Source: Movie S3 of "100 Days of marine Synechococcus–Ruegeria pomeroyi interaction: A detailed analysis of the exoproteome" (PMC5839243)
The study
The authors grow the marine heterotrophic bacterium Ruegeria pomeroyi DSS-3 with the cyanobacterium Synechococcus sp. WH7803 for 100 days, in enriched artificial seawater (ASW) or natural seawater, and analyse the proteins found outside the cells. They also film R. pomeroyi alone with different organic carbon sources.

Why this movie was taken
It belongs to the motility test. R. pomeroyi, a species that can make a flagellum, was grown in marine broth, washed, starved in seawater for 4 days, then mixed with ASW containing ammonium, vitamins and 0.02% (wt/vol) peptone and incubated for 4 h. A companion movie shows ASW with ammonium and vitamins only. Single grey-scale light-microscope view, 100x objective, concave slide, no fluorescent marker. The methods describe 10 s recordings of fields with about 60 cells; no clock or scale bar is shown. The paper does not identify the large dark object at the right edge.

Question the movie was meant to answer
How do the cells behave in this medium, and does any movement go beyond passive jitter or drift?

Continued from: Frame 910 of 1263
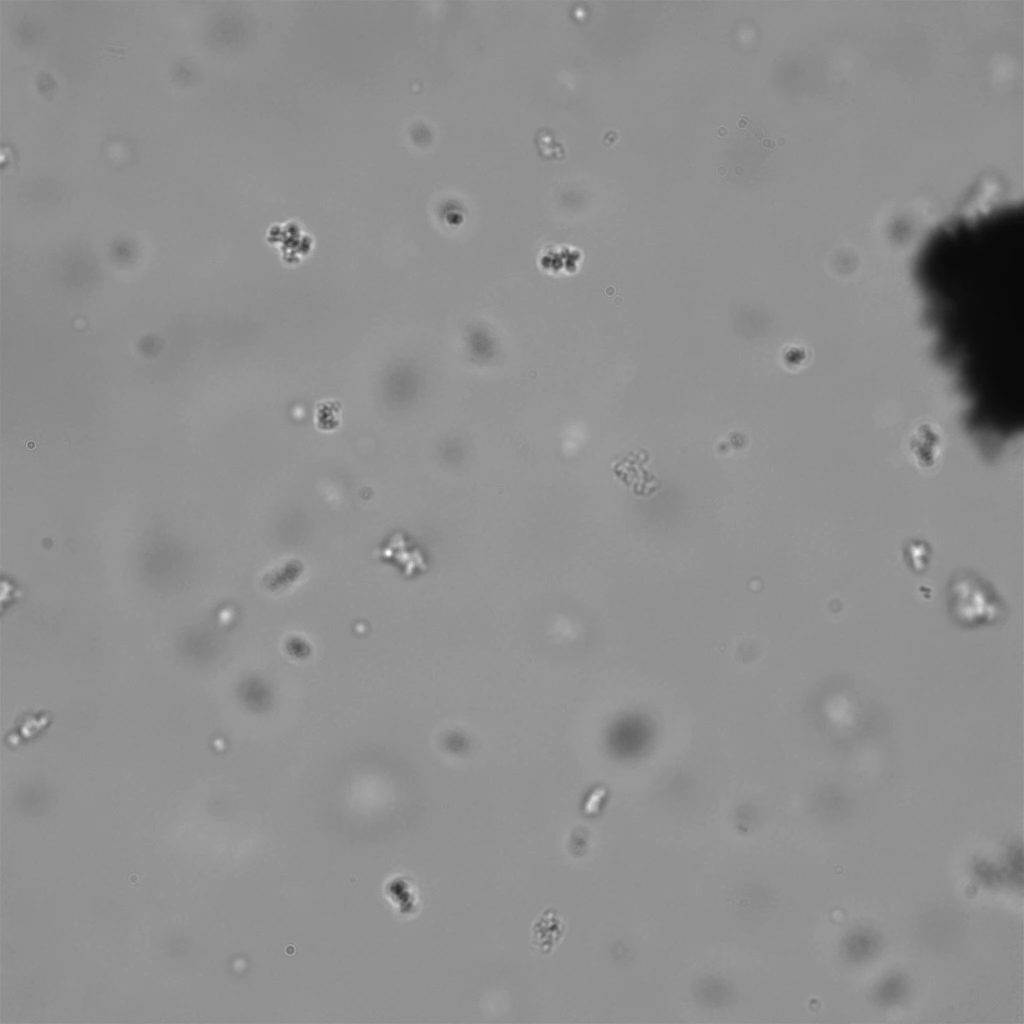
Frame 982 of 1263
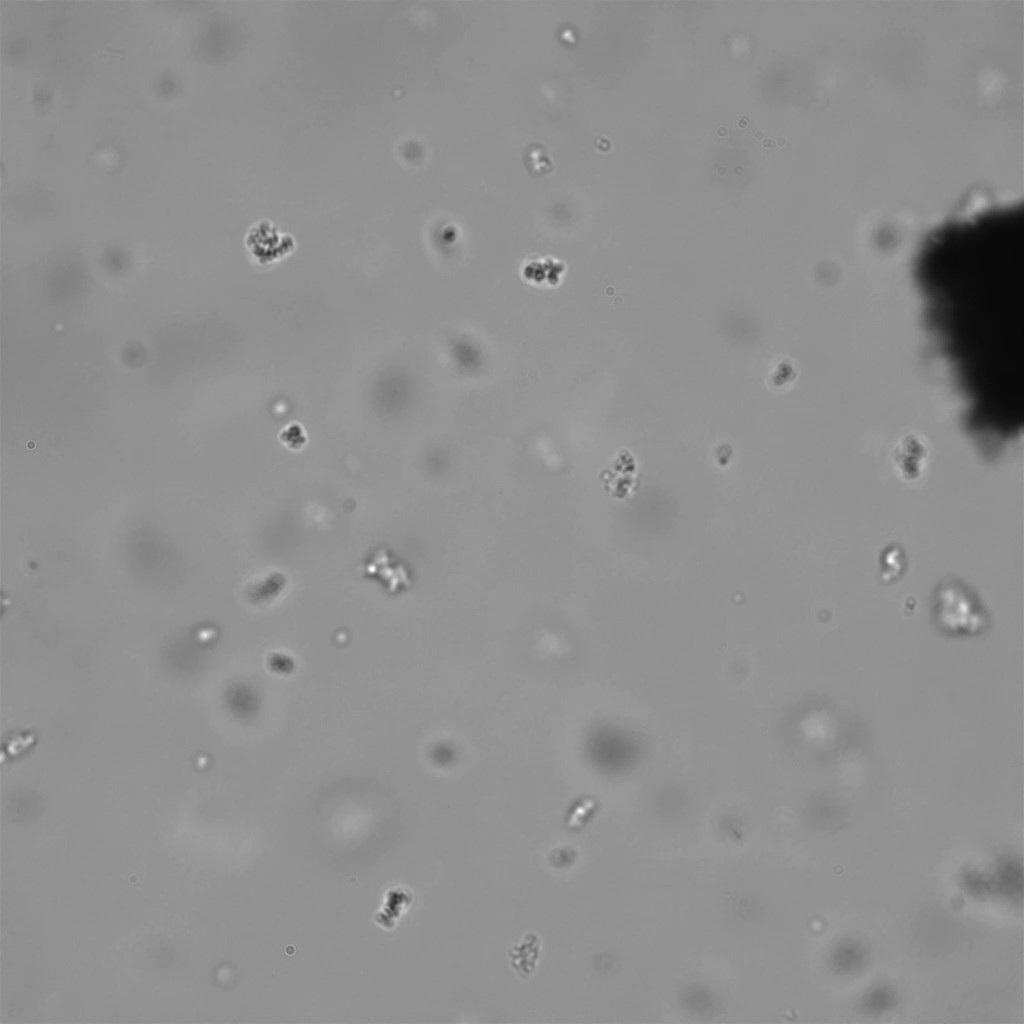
Flow still carries the visible *R. pomeroyi* population, with no convincing swimmer. Sharp and blurred lone bodies shift sideways and down by similar small amounts. The bright lone body left of centre drifts sideways but rises very slightly, then settles a little; that is too small and unsteady to separate from jitter or local flow. The compact clump slides from beside it to just beneath it, about twice as fast sideways, while a gap remains, so nothing shows attachment.

The small dark body above centre now moves little sideways and sinks along with the blurred neighbour it overlaps. This weakens my placing it in the fluid layer of the sharp clumps; contact with the neighbour is possible, though overlap alone cannot show it.

Adhesion holds as clumps roll: the branched clump turns upright, the upper left cross closes into a compact mass, and the lowest elongated clump tilts the other way. At lower left, the lobed clump and its companion reach the edge still together.

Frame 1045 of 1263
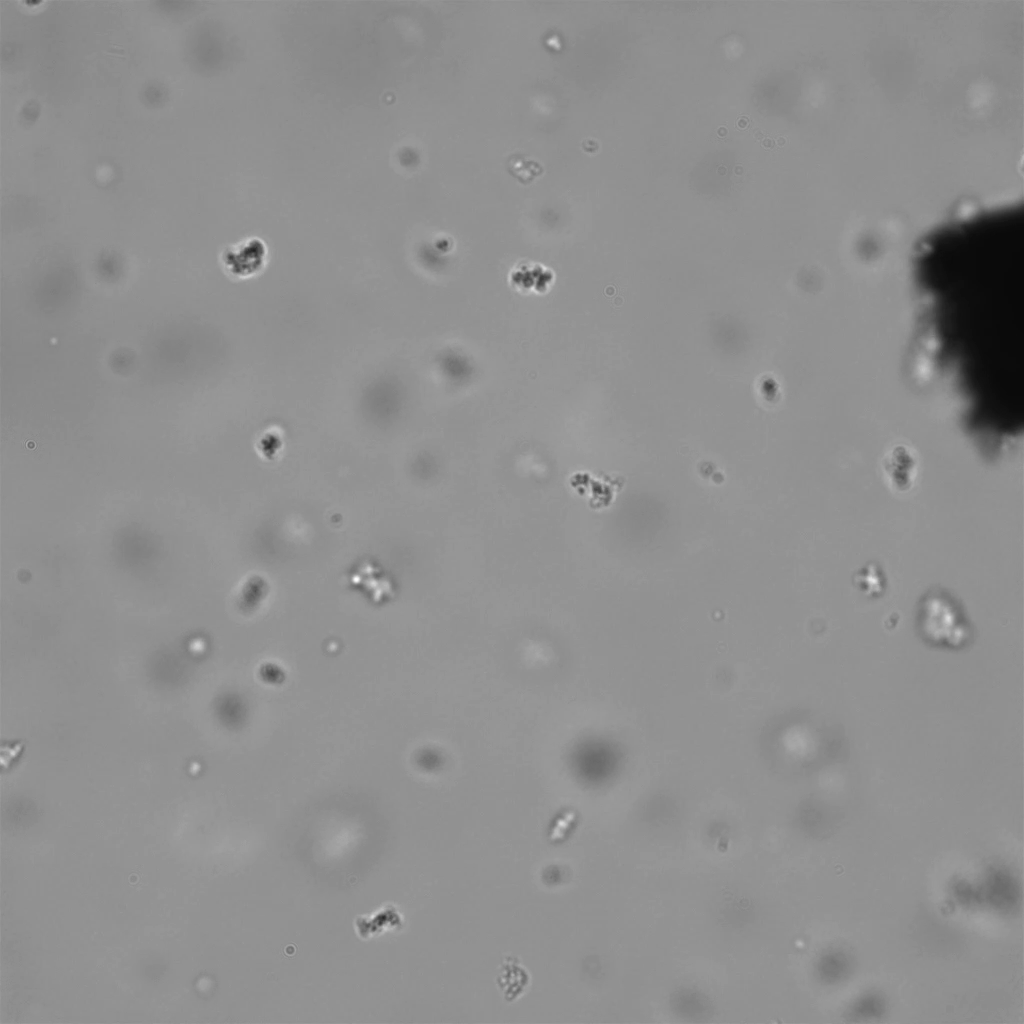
The *R. pomeroyi* population still travels with the flow, now somewhat more slowly, and only one body breaks from it. At the left edge a faint, blurred disc rises while its neighbours sink, about five times as fast as they drift, until it leaves the view. Its climb suggests swimming, but the track is short and never sharply focused. Most in-focus lone bodies move sideways and down in even steps, and the slender rod foreshortens almost to a dot without outrunning its neighbours.

Left of centre, the bright lone body I described as separated from the compact clump closes the gap. It sinks about twice as far as nearby lone bodies until it meets the clump's upper edge, then begins to shift sideways with it. This could be the start of adhesion, but overlap at different depths is as likely, and descent along the drift is not evidence of swimming.

Above centre, by contrast, the blurred body slides out from beneath the small dark one, so the contact I considered possible now looks like chance overlap.

Clumps keep turning without visible shedding: the branched one swings nearly horizontal, and the bright one below the dark object opens into a cross. A bright mass comes into view from behind the fixed dark outline as the flow carries it along.

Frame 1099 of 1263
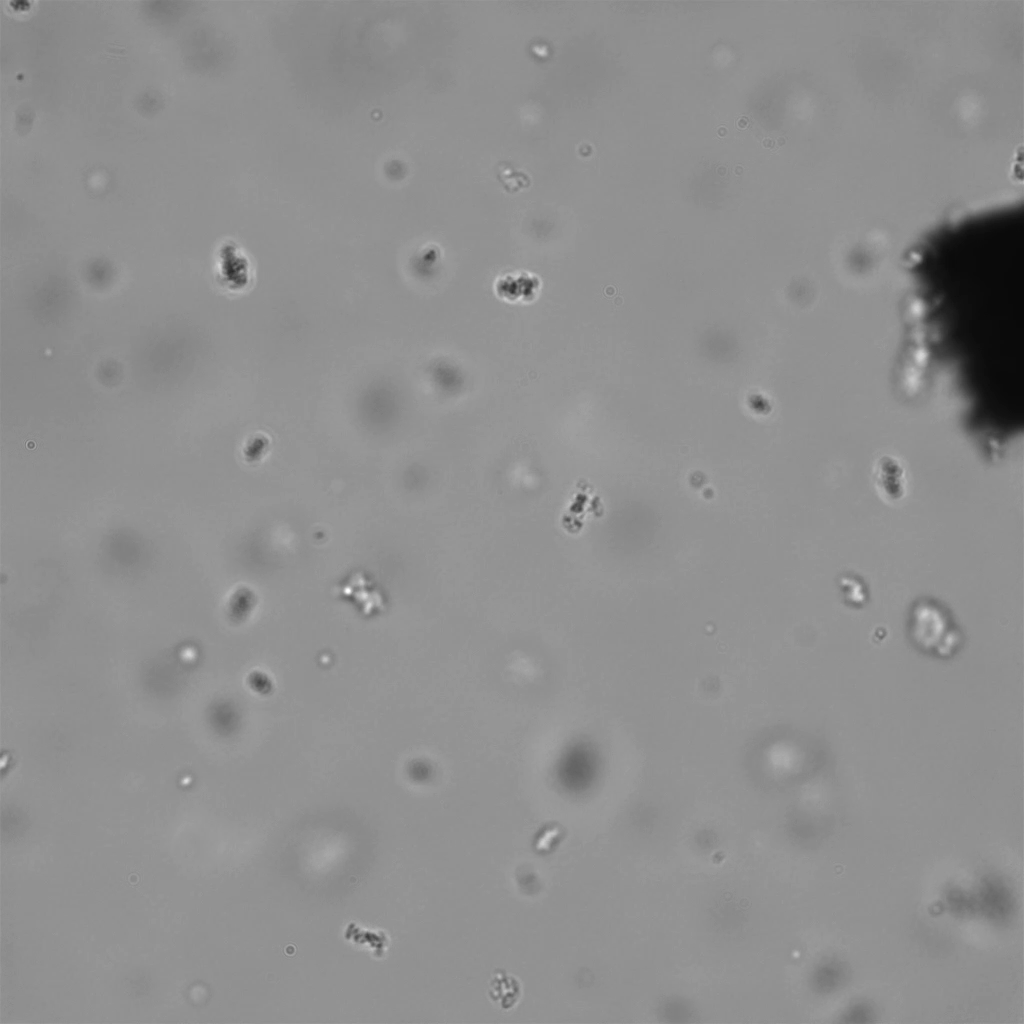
The *R. pomeroyi* population remains passive, with no clear swimmer, so the fast runs seen earlier still look rare. Sharp lone bodies travel sideways and down in small, even steps much like those of the clumps. A blurred body below the tilted rod-like clump in the lower middle goes nearly twice as far sideways, but it moves with the flow, so a faster layer explains it as well as swimming. Near the upper left corner a small dark dot enters at the edge and moves inward, against the sideways drift, but its track is still too short to judge.

I spoke too soon of the blurred body above centre sliding out from beneath the small dark one: the two now keep almost the same spacing, so loose attachment remains possible alongside shared drift.

Adhesion otherwise holds: the branched clump swings from nearly horizontal to upright without visibly shedding cells. A chain of bright lobes becomes more exposed beside the dark object. The whole chain moves at the pace of the general drift, so it is probably a large cell aggregate that the flow is carrying out from behind a fixed outline.

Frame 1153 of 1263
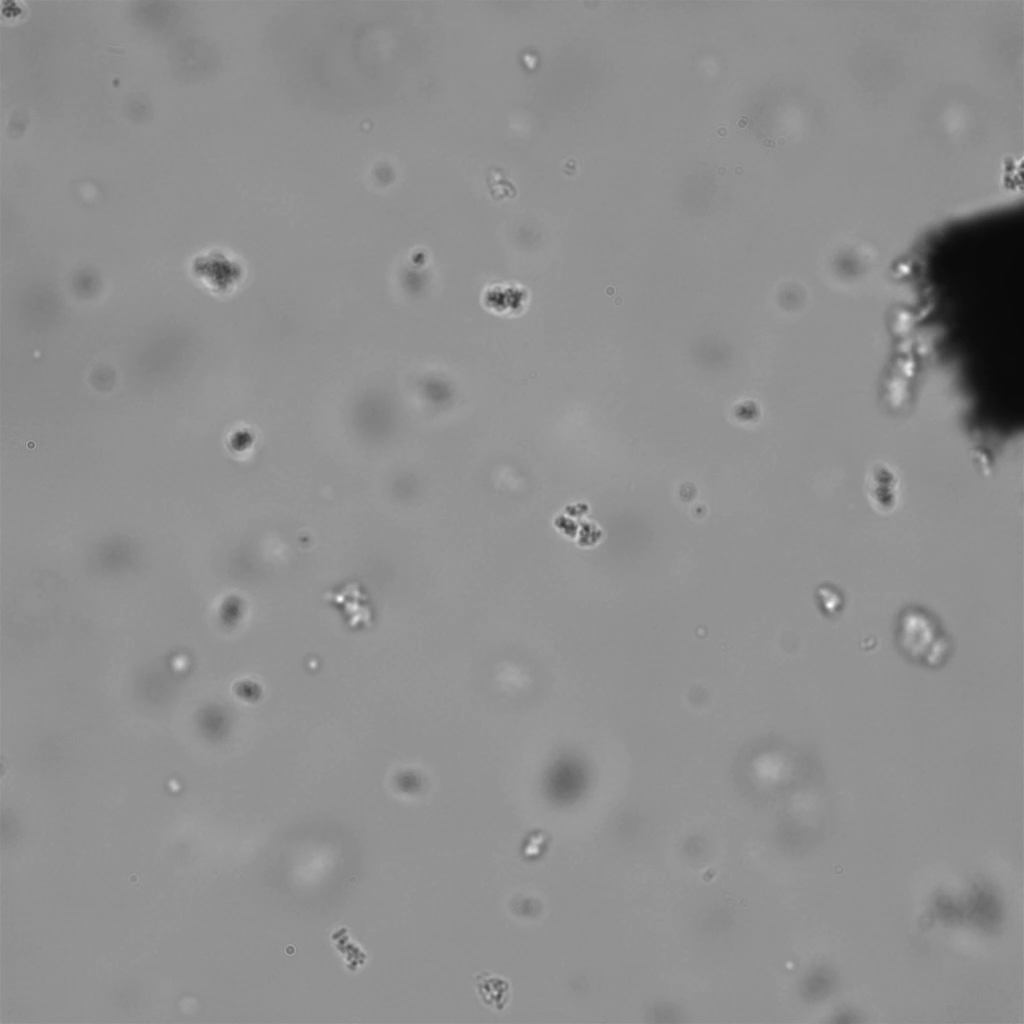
One small *R. pomeroyi*-sized body now gives a strong case for swimming. It is the dark dot that had just entered near the upper left corner. It heads toward the centre, against the sideways drift, and covers roughly seven times its neighbours' distance while sinking little. Neither flow nor Brownian jitter explains so large an opposing displacement, so flagellar propulsion is likely. Motility therefore persists late in the recording, but only in rare cells.

The other visible cells ride the flow. The compact clump left of centre rises slightly as neighbours sink, but it is large and still follows the sideways drift, so local flow is likelier than propulsion. The branched clump turns to show three groups of units that travel together, so adhesion holds. Above centre, the blurred body sinks away from the small dark one, again weakening the case for attachment. More of the bright chain slides into view from behind the dark object's fixed outline; its lobes keep their arrangement as they drift, as expected of one cohesive aggregate.

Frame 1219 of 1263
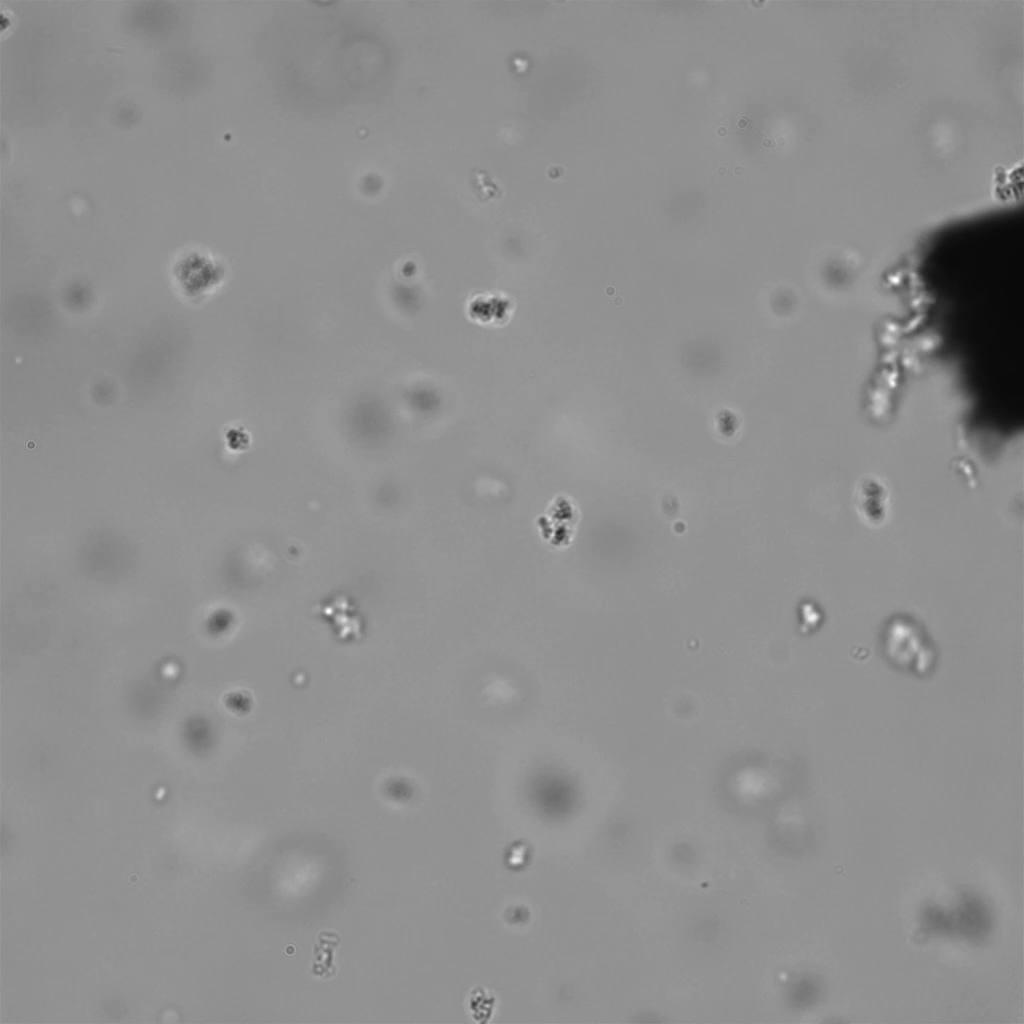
The small body from the upper left corner keeps crossing toward the centre, which makes it one of the better cases for a swimming *R. pomeroyi* cell. It advances in every part of the interval, against the sideways drift, and covers roughly seven to eight times its neighbours' distance. It now descends more steeply than before, but flow cannot account for the opposing sideways travel, and jitter would not keep one heading so long. Flagellar propulsion remains the likeliest cause, though no flagellum is visible.

No other body matches it. Lone cells and most clumps still drift together, while the compact clump left of centre barely moves, more likely through local flow than any activity of its cells. The three groups of the branched clump turn upright together, so adhesion holds. Beside the dark object, the bright chain shows more lobes and a small elongated aggregate clears its lower tip. Both move at about the pace of the general drift past an outline that never moves, so they are probably free aggregates coming out of its shadow, not material swinging from or shed by a surface.

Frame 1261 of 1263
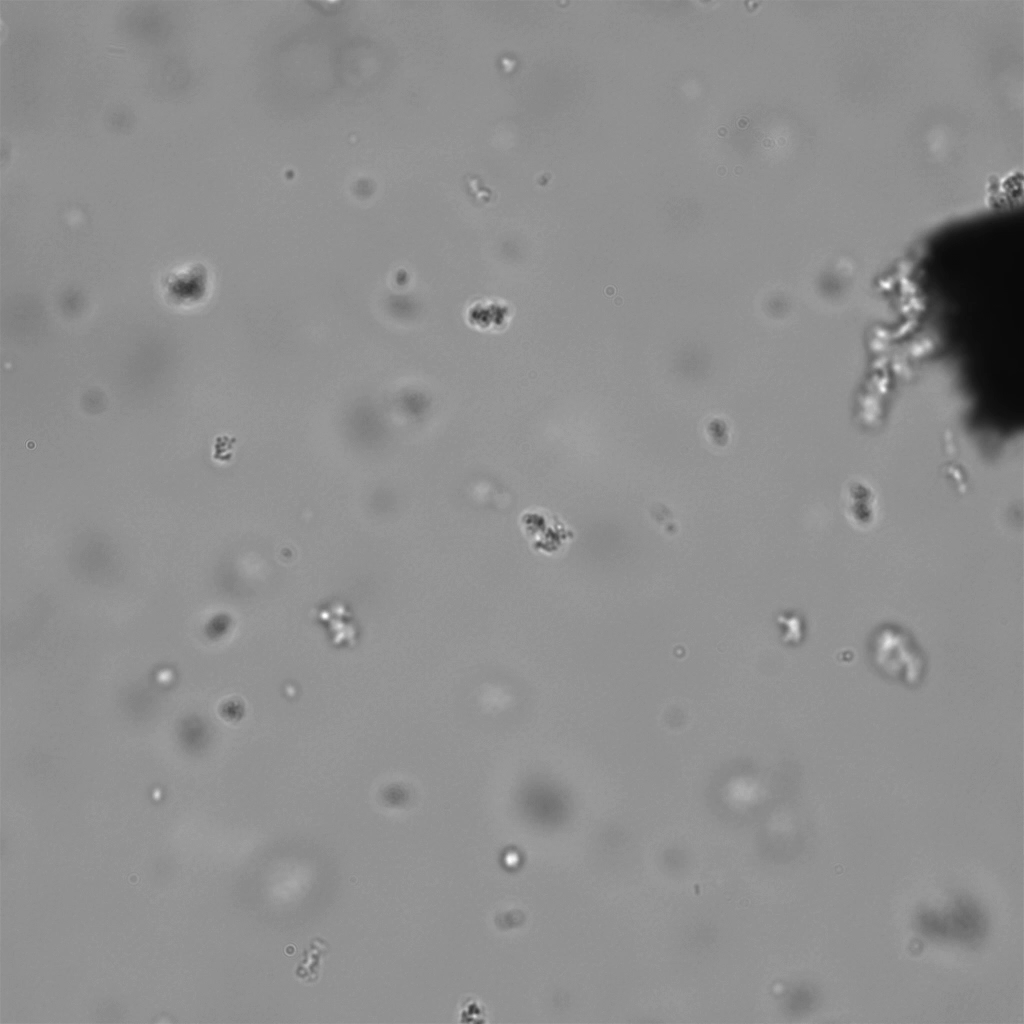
The small body from the upper left is still crossing toward the centre as the recording ends, so a third successive interval supports a swimming *R. pomeroyi* cell. It advances steadily against the sideways drift while descending, covering eight to eleven times its neighbours' distance; it has kept its pace while the general flow has slowed, which separates its motion further from passive transport. Flagellar propulsion remains the likeliest cause.

The rest of the population stays passive. The slender rod near the lower edge turns from a dot to a short line yet only follows the flow. The branched clump rolls from upright to slanted without visible shedding, so adhesion holds. Two small bodies to its right tilt and draw closer while drifting; they could be attached cells turning together, or overlap at different depths. The chain beside the dark object drifts a little farther out of its shadow.

Overall, a few cells probably swim with peptone, while most show no detectable propulsion. This movie alone cannot show that peptone caused the swimming.

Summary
*Ruegeria pomeroyi* appears here as single cells and as clumps of cell-sized units. A flagellated cell can choose its own path, whereas clumps and idle cells go where the water takes them. Most of this population was passive: from frame 1 to 1261, clumps and lone bodies at many depths drifted together, at a pace that fell by about a third. The bright clump at the centre in frame 1 crossed steadily toward the lower left, turning without visibly breaking up. The large dark object never moved and has the same outline in the companion recording, so it is probably part of the optics.

Against this background a few small bodies probably swam. One headed inward from the upper left in frames 1–130, one crossed the centre around 286–337, one climbed at lower left around 367–436, and one above centre rose until about 517. Another entered at the lower edge near 325 and climbed until about 811, mostly as a faint disc. A fast run went down past the central clump before fading by 583, one cell shot up past the upper left clump and out of view around 790–885, and the last crossed inward from 1081 to the end. No clock is shown, so frame numbers serve as times.

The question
Most *R. pomeroyi* in peptone medium show only shared drift, turning and small irregular steps, but a few clearly go beyond that. The best cases opposed all or part of the flow: 286–337 (about ten times the drift speed), 367–436 (about nine), 790–885 (about thirteen), 1081–1261 (about seven to eleven) and the long climb of 325–811 (about four to five). The fast run that ended by 583 was straight but went with the drift. Flagellar propulsion is the likeliest explanation, though no flagellum is visible. Unequal speed along the flow alone was poor evidence, because flow probably varies with depth. In the companion recording without added organic carbon, the same kind of search found no comparable run, which fits its caption of Brownian motion only. With one recording compared for each condition and no calibrated speed or motile fraction, that supports but does not prove that peptone induces swimming.

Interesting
Clumps stay intact while turning, and at lower left a clump and single companion travel together from frame 1 to 982. Cells may adhere through surface polysaccharide, protein or DNA, or have dispersed poorly after washing. I am fairly sure of cohesion, not its cause. Lectin and DNA staining, enzyme treatment and imaging before and after washing would test this.

Swimming is confined to few cells, although all shared the same starvation and feeding. Flagellar expression or energy may differ between cells. In *Synechococcus* co-culture, flagellar proteins made up about a tenth of the *R. pomeroyi* exoproteome, read there as potentially starved cells searching for food [PMC4949626]. I am moderately sure that motility is rare, unsure why. A flagellin reporter, membrane-potential dye and long single-cell tracking could separate these.

Several swimmers change from faint disc to sharp dot and back within one run, so they probably swim obliquely through the focal plane. A single focus may therefore miss swimmers and make runs look brief. I am fairly confident of the focus changes, less so of how many cells are missed. Three-dimensional or holographic tracking would give the true motile fraction.

